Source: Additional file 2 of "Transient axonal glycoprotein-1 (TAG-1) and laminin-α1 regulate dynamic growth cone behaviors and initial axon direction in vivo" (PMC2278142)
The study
The authors film the first axons to grow in the zebrafish midbrain, those of the nucleus of the medial longitudinal fascicle (nucMLF), a cluster of nerve cells on each side of the ventral midbrain whose axons form a tract running towards the hindbrain. They study how the growth cones at the axon tips behave in living embryos, and test the roles of a cell adhesion molecule on axons (TAG-1) and an extracellular matrix protein (laminin-α1).

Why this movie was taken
It is part of the description of normal outgrowth, in an uninjected Tg(pitx2c:gfp) embryo. GFP (white in this greyscale epifluorescence movie) labels the nucMLF neurons, both cell bodies and axons. The yolk was removed and the brain viewed from the ventral side with a 60× objective; anterior is left, ventral midline is up. The excerpt begins at 17 h post fertilization, one image per minute. Many frames in the file are repeats. No clock or scale bar is printed.

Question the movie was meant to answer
How do normal nucMLF growth cones behave as they extend, in relation to the surrounding tissue and to other axons?

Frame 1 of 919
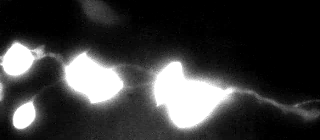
The nucMLF is founding the first longitudinal tract of the ventral midbrain, and at 17 h its pioneer axons are already under way. GFP driven from the pitx2c transgene fills a few neurons strung along the anterior–posterior axis beside the ventral midline; the large bright masses are probably several touching somata, since their signal is saturated and hides the borders between cells. From the most posterior group a thin axon, or small bundle, runs caudally toward the hindbrain. It widens and forks near the edge of the field, which fits a growth cone with a side process, or a second axon splitting off.

Farther anterior, neurons are at an earlier stage or are following: the most anterior bright soma bears a flared, veil-like expansion on its posterior side, probably a growth cone, and faint processes bridge one cell group to the next. These followers could therefore use neighbouring somata and axons as a substrate.

In growth cones generally, actin-driven filopodia and lamellipodia sample the surroundings, adhesion gives traction, and microtubules consolidate the chosen path. Here the surroundings offer unlabelled neuroepithelium, matrix such as laminin, and other axons carrying adhesion molecules such as TAG-1. The movie asks how untreated growth cones behave among these; a single frame cannot yet show advance or contact choice.

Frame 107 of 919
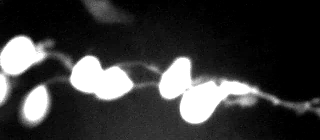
A second growth cone is apparently emerging from the posterior cell group. Within about 35 minutes a small lobe swells beside the base of the pioneer axon and lengthens into a blunt, broad-ended process running caudally on its lateral side. It is probably a follower; it stays close to the axon, but contact, and any use of adhesion molecules such as TAG-1, cannot be read from this view.

The most anterior neuron does two things. Its flared veil narrows into a short finger angled toward the midline, off the axon that continues to the next cells, which fits a side protrusion probing and partly retracting rather than the leading growth cone I suggested earlier. In the last third of the interval a bright lobe also pushes out at the base of that axon and lies along it, probably a new growth cone starting on an existing shaft.

The linking axons keep their routes, as expected of consolidated, microtubule-filled shafts; their late brightening coincides with a focus change. The masses now resolve into separate touching somata. The pioneer's branched distal part still reaches the field edge, so its advance cannot be measured.

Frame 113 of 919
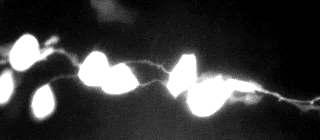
The neurons show no clear advance over this short interval. All the cells shift together as the focus sharpens in one step, so the thinner axons and more angular somata reflect a better focal plane, not remodelling.

That plane does clarify the tract's architecture. Two slender axons take separate routes between neighbouring cell groups, the medial one slightly kinked and beaded, and meet only at the somata. The neurons are therefore not yet joined in one tight fascicle here, although followers could still use cell bodies as stepping stones. The pioneer's shaft is fine, with tiny side spikes, probably filopodia, and its distal part resolves into one crisp and one blurred strand. This favours two axons or branches at different depths over the single spread growth cone I first suggested.

The follower process stays blunt and blurred while the pioneer is sharp, so it probably lies at another depth, which weakens the case for contact along its length. The anterior neuron's midline-directed finger persists, distinct from its axon.

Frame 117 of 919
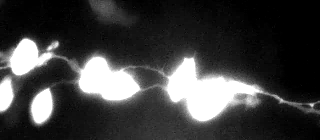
The followers' axons now look as if they end in growth cones at the next cell group, rather than being only the consolidated links I described earlier. The anterior neuron's axon widens into a streaked veil against the middle somata, and the medial linking axon bears short spikes, probably filopodia, just before the posterior group. Both fit growth cones exploring neighbouring somata, though the axons could continue hidden beneath the saturated cells.

These details emerge with another whole-field shift and sharper focus, so they are not clear evidence of new growth. The somata's fuller outlines are glare, not fusion.

The pioneer's distal strands are now both sharp and joined by a small web, so my separate-depths reading weakens; a branch or two touching axons remain possible. The lateral follower now shows an irregular tip that nearly reaches the pioneer, making contact plausible again, but it has not clearly advanced.

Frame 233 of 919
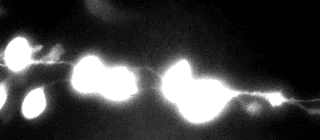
A follower growth cone is now advancing caudally along the pioneer axon, steadily for more than half an hour. The thick, saturated taper beside the posterior somata progressively narrows to a thin shaft, while a bright, irregular swelling moves outward until it reaches the pioneer's fork. This fits actin-driven advance with the axon consolidating behind, probably using the pioneer as an adhesive substrate. TAG-1 is a candidate, but untested here. I earlier took this taper for the pioneer's base. Ahead of it, the fork itself slips back toward the somata, so the pioneer's two strands part a little before the follower arrives. The lateral process I called the follower does not advance: it rounds up and dims, so it may be retracting or leaving focus.

The anterior neuron's midline-directed finger breaks into beads, leaving one round bead on a fine thread. The bead draws back toward the soma and is gone as a new stub appears there, which suggests withdrawal into the cell. The bright lobe at the base of that neuron's axon moves out along the shaft and spreads into a fan, so it is probably a growth cone travelling on the axon. Late on, the arched axon straightens, probably under tension. The other linking axons keep their routes; their fading is probably defocus.

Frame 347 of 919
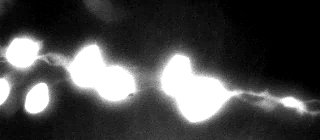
Growth cones in the nucMLF are now spreading and advancing along existing axons, and the caudal one closes axons together as it goes. The follower's swelling sits at the pioneer's fork and the fork moves caudally with it, so the two strands that had been parting are brought back together. This fits a growth cone adhering to both and zippering them, although its glare hides the exact junction.

Behind the anterior soma, the fan first points toward the midline, then swings down onto the axon and lengthens caudally until it meets the middle somata. Probably its midline side lost adhesion while contacts with the axon and cell bodies held. The straight axon beneath it becomes kinked, which fits lost tension or the growth cone tugging on it. That soma's medial stump briefly sends out a fine filopodium, then shortens into the cell.

I suggested that the caudal lateral process was retracting, but its blurred lobe moves slowly caudally, elongates and draws close to the follower's shaft, so it is probably a second growth cone trailing the first. The medial link between the middle and posterior somata fades into haze; retraction and defocus both remain possible.

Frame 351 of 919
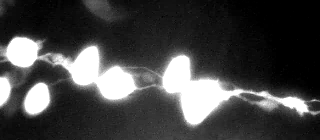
The neurons did not measurably advance here; the whole field sharpens in one step, so thinner axons and separated somata reflect a better focal plane. That plane settles one question: both axons linking the middle and posterior somata are still present, the medial one arched and the other straighter, so the haze I reported was defocus, not retraction. A faint rounded patch between them may be another growth cone or an out-of-focus cell.

Caudally, the follower's growth cone is broad and ragged, with short filopodia-like spikes, and both pioneer strands run straight out of its leading edge. That supports the idea that it rides at the fork and holds the strands together. The trailing lobe now connects by its own thin shaft to the axon base near the posterior somata, and its tip nearly touches the leading follower's shaft. This strengthens the reading of a second growth cone using earlier axons as a probable substrate, though contact is unproven.

The anterior growth cone appears as a spiky mesh against its axon and the middle somata. The lateral neuron's fine process toward those somata is sharp again, probably an axon joining the tract.

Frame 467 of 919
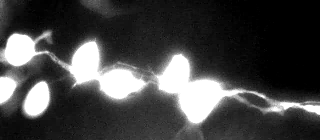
The nucMLF followers keep converging on shared routes. The caudal leader carries the pioneer's fork to the field edge and leaves a thinner shaft, while the trailing growth cone moves along its own lateral shaft, compacts, then flattens against the leader's axon. The two shafts now enclose a lens-shaped gap and meet beyond it, which suggests selective axon–axon adhesion at the tip, though depth is unresolved.

The anterior fan passes onto the middle somata, leaving a slim, two-stranded axon. A spike then appears on their far lateral edge, perhaps a filopodium of the same growth cone crossing the cells. Beyond, the medial link gains a second strand with short spikes near the posterior somata, probably another follower. The two middle somata part from each other as this happens.

The anterior soma's medial stump regrows into a stalk with a flared tip, so this neuron keeps exploring on its midline side. A posterior neuron bulges laterally, then recoils, leaving a faint process that widens away from the cell; a large transient protrusion or a departing cell could explain this.

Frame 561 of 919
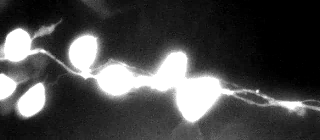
The nucMLF tract is thickening as followers move caudally from cell to cell. Between the middle and posterior somata, where only thin strands ran, ragged lobes emerge from the caudal side of the middle soma, advance, and merge into a thick saturated bridge. This is probably the anterior growth cone emerging after crossing those cells, though an axon of the middle neuron itself could look the same. Behind it, the two-stranded anterior axon becomes one fine shaft, which fits zippering or consolidation; the lateral spike withdraws early.

Caudally, the trailing growth cone slides past the meeting point along the leader's axon at about twice its earlier pace, which supports the axon-as-substrate reading. A fine extra strand runs medially from the posterior somata, perhaps another follower. The pioneer's two strands, no longer held by the leader, begin to part again near the field edge.

The more medial middle soma rounds up and shifts off the axon, keeping a narrow neck. The anterior neuron's medial process becomes a spindle with a thin leading filopodium, extending into unlabelled tissue without an evident axon partner. The lateral neuron's fine, wavering process still spans to the tract.

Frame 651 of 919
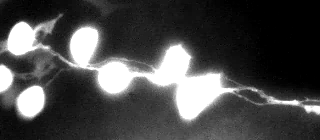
The followers continue caudally, and one tests the neighbouring tissue before returning to the tract. The trailing growth cone spreads a broad lobe laterally off the leader's axon, holds it for a while, then pulls it in and compacts against the axons as it moves to the field edge. Adhesion to axons probably outcompeted the lateral substrate, although TAG-1 and laminin are not tested here.

Between the middle and posterior somata, the thick bridge empties from its anterior end, leaving a thin shaft. That supports a growth cone having passed onto the posterior cells.

A new follower is also taking shape anteriorly: a hazy band from a lateral neuron gathers into a mesh-like fan beside the anterior axon, with a narrow stalk behind it. Contact is unproven, as it lies partly out of focus. The anterior axon's base briefly splits into strands, perhaps another follower. The lateral neuron's wavering process becomes straight, probably under tension, while the medial process widens and changes shape without net advance.

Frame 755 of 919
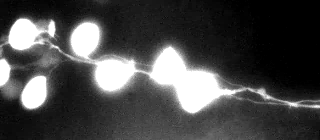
Follower growth cones keep using the tract, while the exploratory process beside it turns back. The anterior neuron's medial process loses its pointed filopodium and compacts into a knob on a narrow stalk; late on, the knob swings around to point at the neuron's own axon, with fine filopodia beneath it. Probably its midline adhesions failed, but axon contact is not proven. A dimmer, out-of-focus lobe stays beside the soma, so the neuron or a neighbour keeps a second protrusion there.

Along the main route, the anterior axon thins near the rounded middle soma as the arched strand over the next soma broadens and ends in a ragged tip at its caudal edge. That fits another follower growth cone crossing from axon to cell body.

Caudally, the trailing growth cone leaves the field early and its shaft slims. A spiky swelling then enlarges on the medial strand, perhaps a new follower or a branch point. Soon after that departure the axons' meeting point shifts caudally, lengthening the gap between them, so axon–axon adhesion is probably reversible here; in cultured olfactory axons, tension unzips shafts that adhesion holds together [PMC5478281]. The lateral fan barely advances, and the straight process slackens into a curve.

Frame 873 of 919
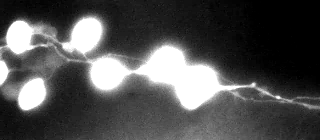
The anterior neuron's medial process has become a caudally directed growth cone that rejoins the tract. Its knob swings parallel to the axon and sends a fine filopodium ahead, which appears to reach the axon. The body follows, spreads, and ends against the rounded middle soma, trailing a separate strand beside the older axon. My "turns back" was therefore too simple: this was a turn, with traction probably shifting from midline tissue to the axon and then the cell body, though depth leaves contact unproven. The hazy lobe beside the anterior soma does not follow; it stays on the medial side and widens, probably a second growth cone.

Farther along, ragged lobes again fill the gap between the middle and posterior somata, then the bridge thins from its anterior side. This repeat supports the ragged-tipped follower having crossed the middle soma and moved on.

Caudal to the posterior somata, a lateral lobe grows off the axons, shrinks, regrows and shrinks again, probably another growth cone testing side tissue. The spiky medial swelling dwindles to small beads without clear advance, which weakens the follower reading there. Near the field edge the pioneer's strands part farther back, another sign that axons can unzip.

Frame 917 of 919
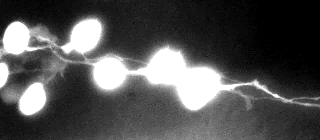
Follower growth cones are still joining the tract as the movie ends, and still testing tissue beside it. The hazy lateral fan gathers against the anterior axon, and its stalk sharpens into a thin line leading back to a more anterior, lateral neuron. This strengthens the growth-cone reading. Short filopodia appear on the fan's caudolateral side and persist in changing form, so it probes free tissue even while beside the axon; contact remains unproven. On the medial side of the anterior soma, the other hazy lobe spreads caudally beside the newly laid strand, which fits a further growth cone starting to follow it.

Caudal to the posterior somata, the probing lobe moves caudally along the lateral axon, then enlarges into a hook pointing away from the tract. That movement favours a follower's growth cone over a fixed side branch. The neighbouring medial axon keeps its route.

The bridge between the middle and posterior somata stays narrow and ends as an even shaft, while small spikes appear on the medial edge of the posterior somata. These fit a growth cone already on those cells, but saturation hides its path.

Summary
The nucMLF builds its tract by sequential outgrowth: early axons run caudally, and later growth cones advance near them and over neighbouring somata. Actin-driven protrusion, adhesion and microtubule consolidation are known to power such growth, but none is labelled here. The excerpt begins at 17 h. Each image is held for three file frames, so about 306 images cover 5 hours, to roughly 22 h.

At frame 1, thin axons already link cell groups, and one reaches the caudal field edge. Between frames 131 and 233 (about 43–77 min) a follower's broad growth cone moves to the pioneer's fork; it then carries the fork caudally and is at the field edge by frame 467 (155 min), covering about two soma lengths in under two hours. A second growth cone trails it, roughly doubling its pace once it lies on the leader's axon. Anteriorly, a growth cone reaches the middle somata by frame 351; the bridge beyond thickens by frame 561 and has thinned by 651, fitting passage across the cells, and the sequence repeats by frame 873. A medial process explores at frame 651 (217 min), then turns caudally and rejoins the tract by frame 873 (291 min). At frame 917, followers still probe laterally.

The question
Normal nucMLF growth cones extend dynamically but with a caudal bias. They spread, put out filopodia and side lobes, partly retract and compact, leaving thin shafts. Most followers stay close to earlier axons or somata, yet they also test unlabelled tissue and can return, or turn onto the tract. Frames 131–467 show advance along an axon, 561–651 lateral spreading and return, and 755–873 the turn. In the same paper's movie of a TAG-1 morphant, by contrast, axons leave the tract and keep growing far into the surrounding tissue.

The movie answers partly. It shows behaviour clearly, but epifluorescence cannot prove contact, saturation hides paths across somata, and surrounding tissue is invisible. One untreated embryo cannot test TAG-1 or laminin, or give typical rates.

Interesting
1. The medial middle soma leaves the chain of cells while keeping a narrow neck (frames 351, 651, 917). It may be migrating, or displaced by tissue movement. I am confident of the displacement, not its cause. Nuclear and membrane labels in confocal time-lapse, with neighbouring cells marked, would separate these.

2. Axon pairs zip while a growth cone passes and unzip afterwards. The pioneer's fork slips back toward the somata until about frame 241, moves caudally with the leader until about frame 420, then recedes again to the end; a second pair nearer the somata unzips soon after the trailing growth cone leaves (frames 687–755). Confidence is good for the fork's movement, moderate for adhesion as its cause, because strands could overlap at different depths. In cultured olfactory axons, zippering reflects adhesion competing with tension [PMC5478281]. Single-axon colours in 3D, with and without TAG-1 knockdown, would test this here.

3. Axons kink, straighten and slacken as growth cones and somata move (frames 185–347, 561–651, 651–755). Growth cones may pull on older axons, although soma movement or whole-tissue deformation could do the same. Confidence is low. Laser cutting an axon and measuring recoil would test for tension.

